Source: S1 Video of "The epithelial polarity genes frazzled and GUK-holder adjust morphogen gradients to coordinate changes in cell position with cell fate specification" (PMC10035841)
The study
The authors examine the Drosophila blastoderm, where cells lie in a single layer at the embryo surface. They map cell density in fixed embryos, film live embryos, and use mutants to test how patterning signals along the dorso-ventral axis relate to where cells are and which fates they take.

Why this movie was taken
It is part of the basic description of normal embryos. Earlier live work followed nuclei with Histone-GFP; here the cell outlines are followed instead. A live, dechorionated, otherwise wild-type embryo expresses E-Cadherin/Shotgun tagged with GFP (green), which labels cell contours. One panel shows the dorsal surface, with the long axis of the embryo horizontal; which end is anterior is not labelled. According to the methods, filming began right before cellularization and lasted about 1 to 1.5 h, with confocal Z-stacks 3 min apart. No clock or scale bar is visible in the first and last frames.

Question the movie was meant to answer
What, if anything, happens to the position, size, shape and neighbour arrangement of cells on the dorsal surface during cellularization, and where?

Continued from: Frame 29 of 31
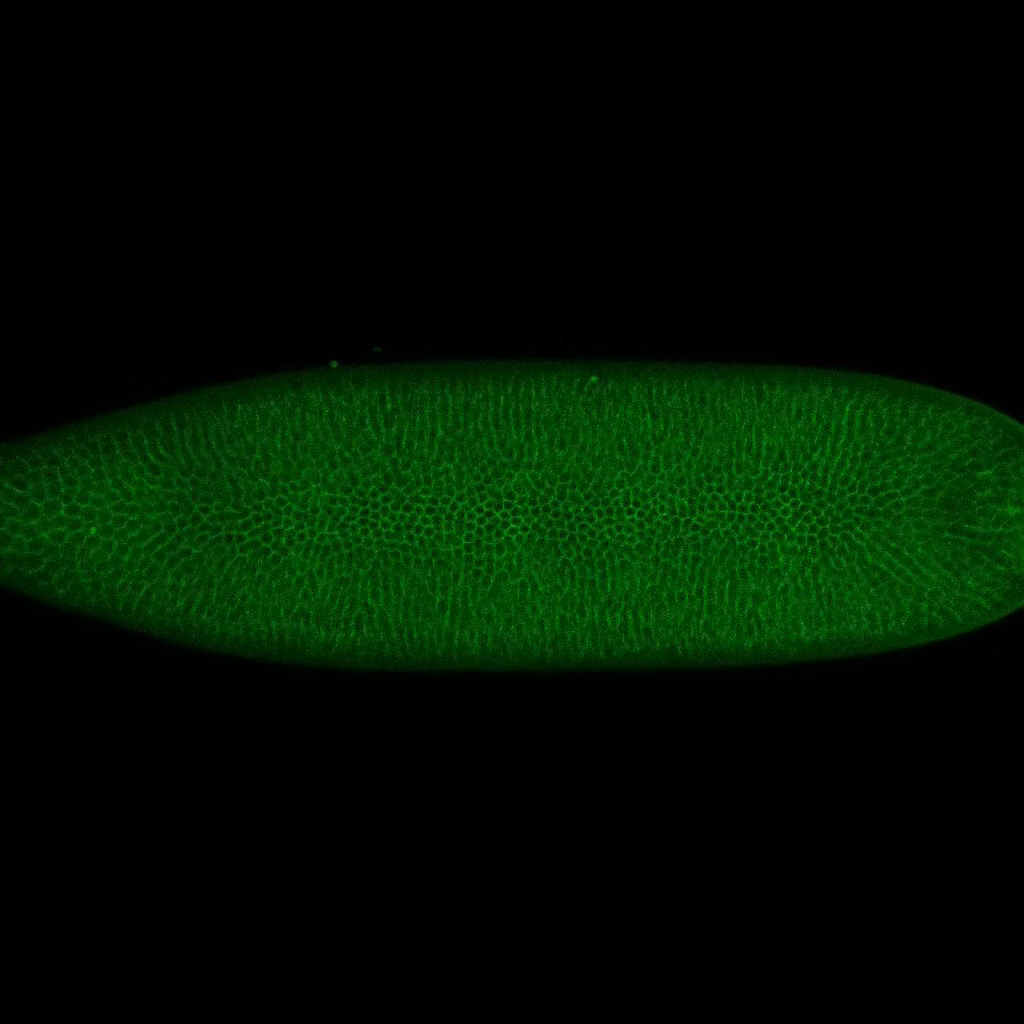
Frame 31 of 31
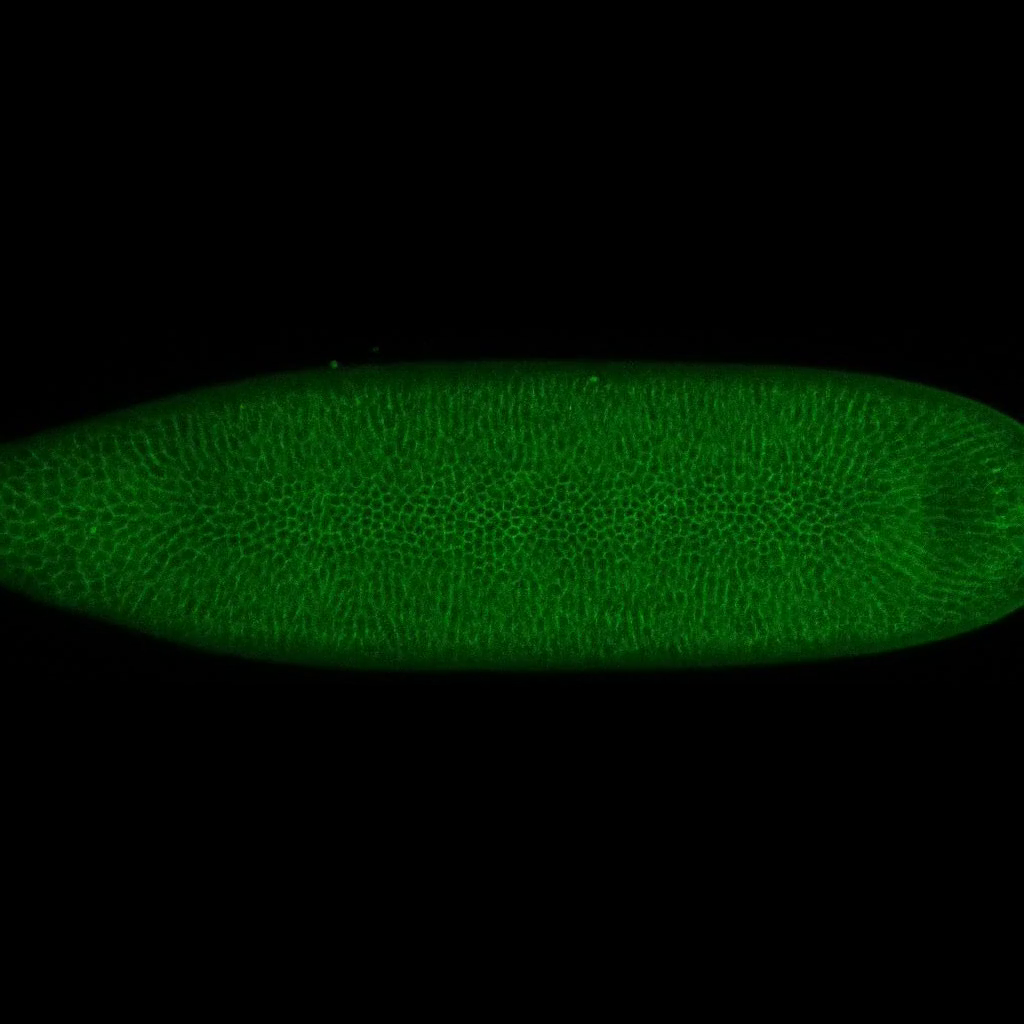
The blunt end of the dorsal epithelium changes most as the movie closes. In about 3 minutes, cells just inside it move roughly half a cell width toward the pole, continuing the earlier reversal. Beyond them the pattern changes so abruptly that cells can no longer be followed: a diffuse E-Cadherin zone brightens and ends along a sharp transverse edge, next to a darker area crossed by lines running toward the pole, with brighter spots beyond. If this end is posterior, the tissue is probably starting to tilt or flatten ahead of midgut invagination. Lateral membranes seen at a slant could look alike, and no fold or pole-cell displacement is clear.

Tapered-end cells still creep toward mid-embryo, and mid-embryo cells hold their place where the streams met. Closed outlines spread by another row or so around mid-embryo as flank streaks shorten further, which again suits E-Cadherin gathering near the apices.

Tapered-end cells remain about twice the area of mid-dorsal ones. Overall, the dorsal cells have converged on mid-embryo from both ends and been packed closer, keeping almost all the neighbours that can be followed; the blunt end has begun to move back.

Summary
The syncytial blastoderm divides its surface into cells as membrane furrows grow between nuclei, and E-Cadherin joins neighbours at junctions. Eleven of the 31 frames repeat the one before, leaving 20 distinct images; at 3 min each they span about 57 min.

In frames 1–9 (about 0–15 min), weak outlines sharpen as diffuse E-Cadherin recedes, and tapered-end cells begin drifting toward mid-embryo. In frames 9–17 (to about 30 min), cells converge from both ends and from the flanks, while the strip of closed polygons narrows as E-Cadherin probably extends deeper along slanted lateral membranes. Axial convergence peaks in frames 20–25 (about 36–45 min), at roughly a cell width in 6 min from each end. From frame 26 the strip widens again without mid-dorsal cells enlarging, probably as E-Cadherin gathers near the apices, and blunt-end cells reverse toward their pole. Bright patches mostly fade between frames 17 and 25. No division or definite fold is seen.

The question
Cells do move and shrink, and they do so mainly without exchanging neighbours. Along the dorsal side, tapered-end cells travel about four to five mid-dorsal cell widths toward mid-embryo and blunt-end cells about three, before the latter partly return; displacement falls to zero near mid-embryo, where the stationary multicellular contact lies. Marks outside the cells stay fixed meanwhile. Flank cells approach the midline by one to two cell widths, part of which may be E-Cadherin moving inward on a curved surface. Outlines followed near the midline lose about a fifth to a quarter of their area between frames 10 and 28, and about 95% of the contacts that can be followed persist. In the companion recording, seven dorsal cells also shrink, by about a quarter in total. Tapered-end cells are about 1.4 times the area of mid-dorsal ones at first and about twice by the end, so the density difference grows. This agrees with nuclear flow toward mid-dorsal positions in other embryos, where density patterns depend on both axial patterning systems (PMC1794437); this movie does not test the cause. Circumferential stretching of flank cells is confounded by curvature.

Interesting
1. The blunt end reverses direction (frames 26–31), then shows a sharp transverse edge beside a darker area in frame 31. This could be the first posterior movement before midgut invagination, which pulls on neighbouring tissue in other embryos (PMC4636290). Confidence is high that cells move back toward the pole, low about why, because the axis is unlabelled. Longer filming with a myosin reporter, and comparison with *fog* mutants, would test it.

2. E-Cadherin patches near the tapered end slide toward the pole while the cells around them go the other way (frames 1–13), then fade without nearby borders clearly brightening. They are probably over the cells or in a mobile superficial pool. Confidence is high that they move relative to the cells, low about their nature. Full Z-stacks, a membrane marker and blocked dynamin (*shibire*) would separate these.

3. Flank streaks lengthen until about frame 17, then shorten as closed outlines spread (frames 25–31). This probably reports E-Cadherin first spreading down the lateral membranes, then concentrating apically, with moderate confidence. Convergence from the tapered end continues during the shortening, which argues against depth changes alone producing the flow. Side views of E-Cadherin depth would test this.

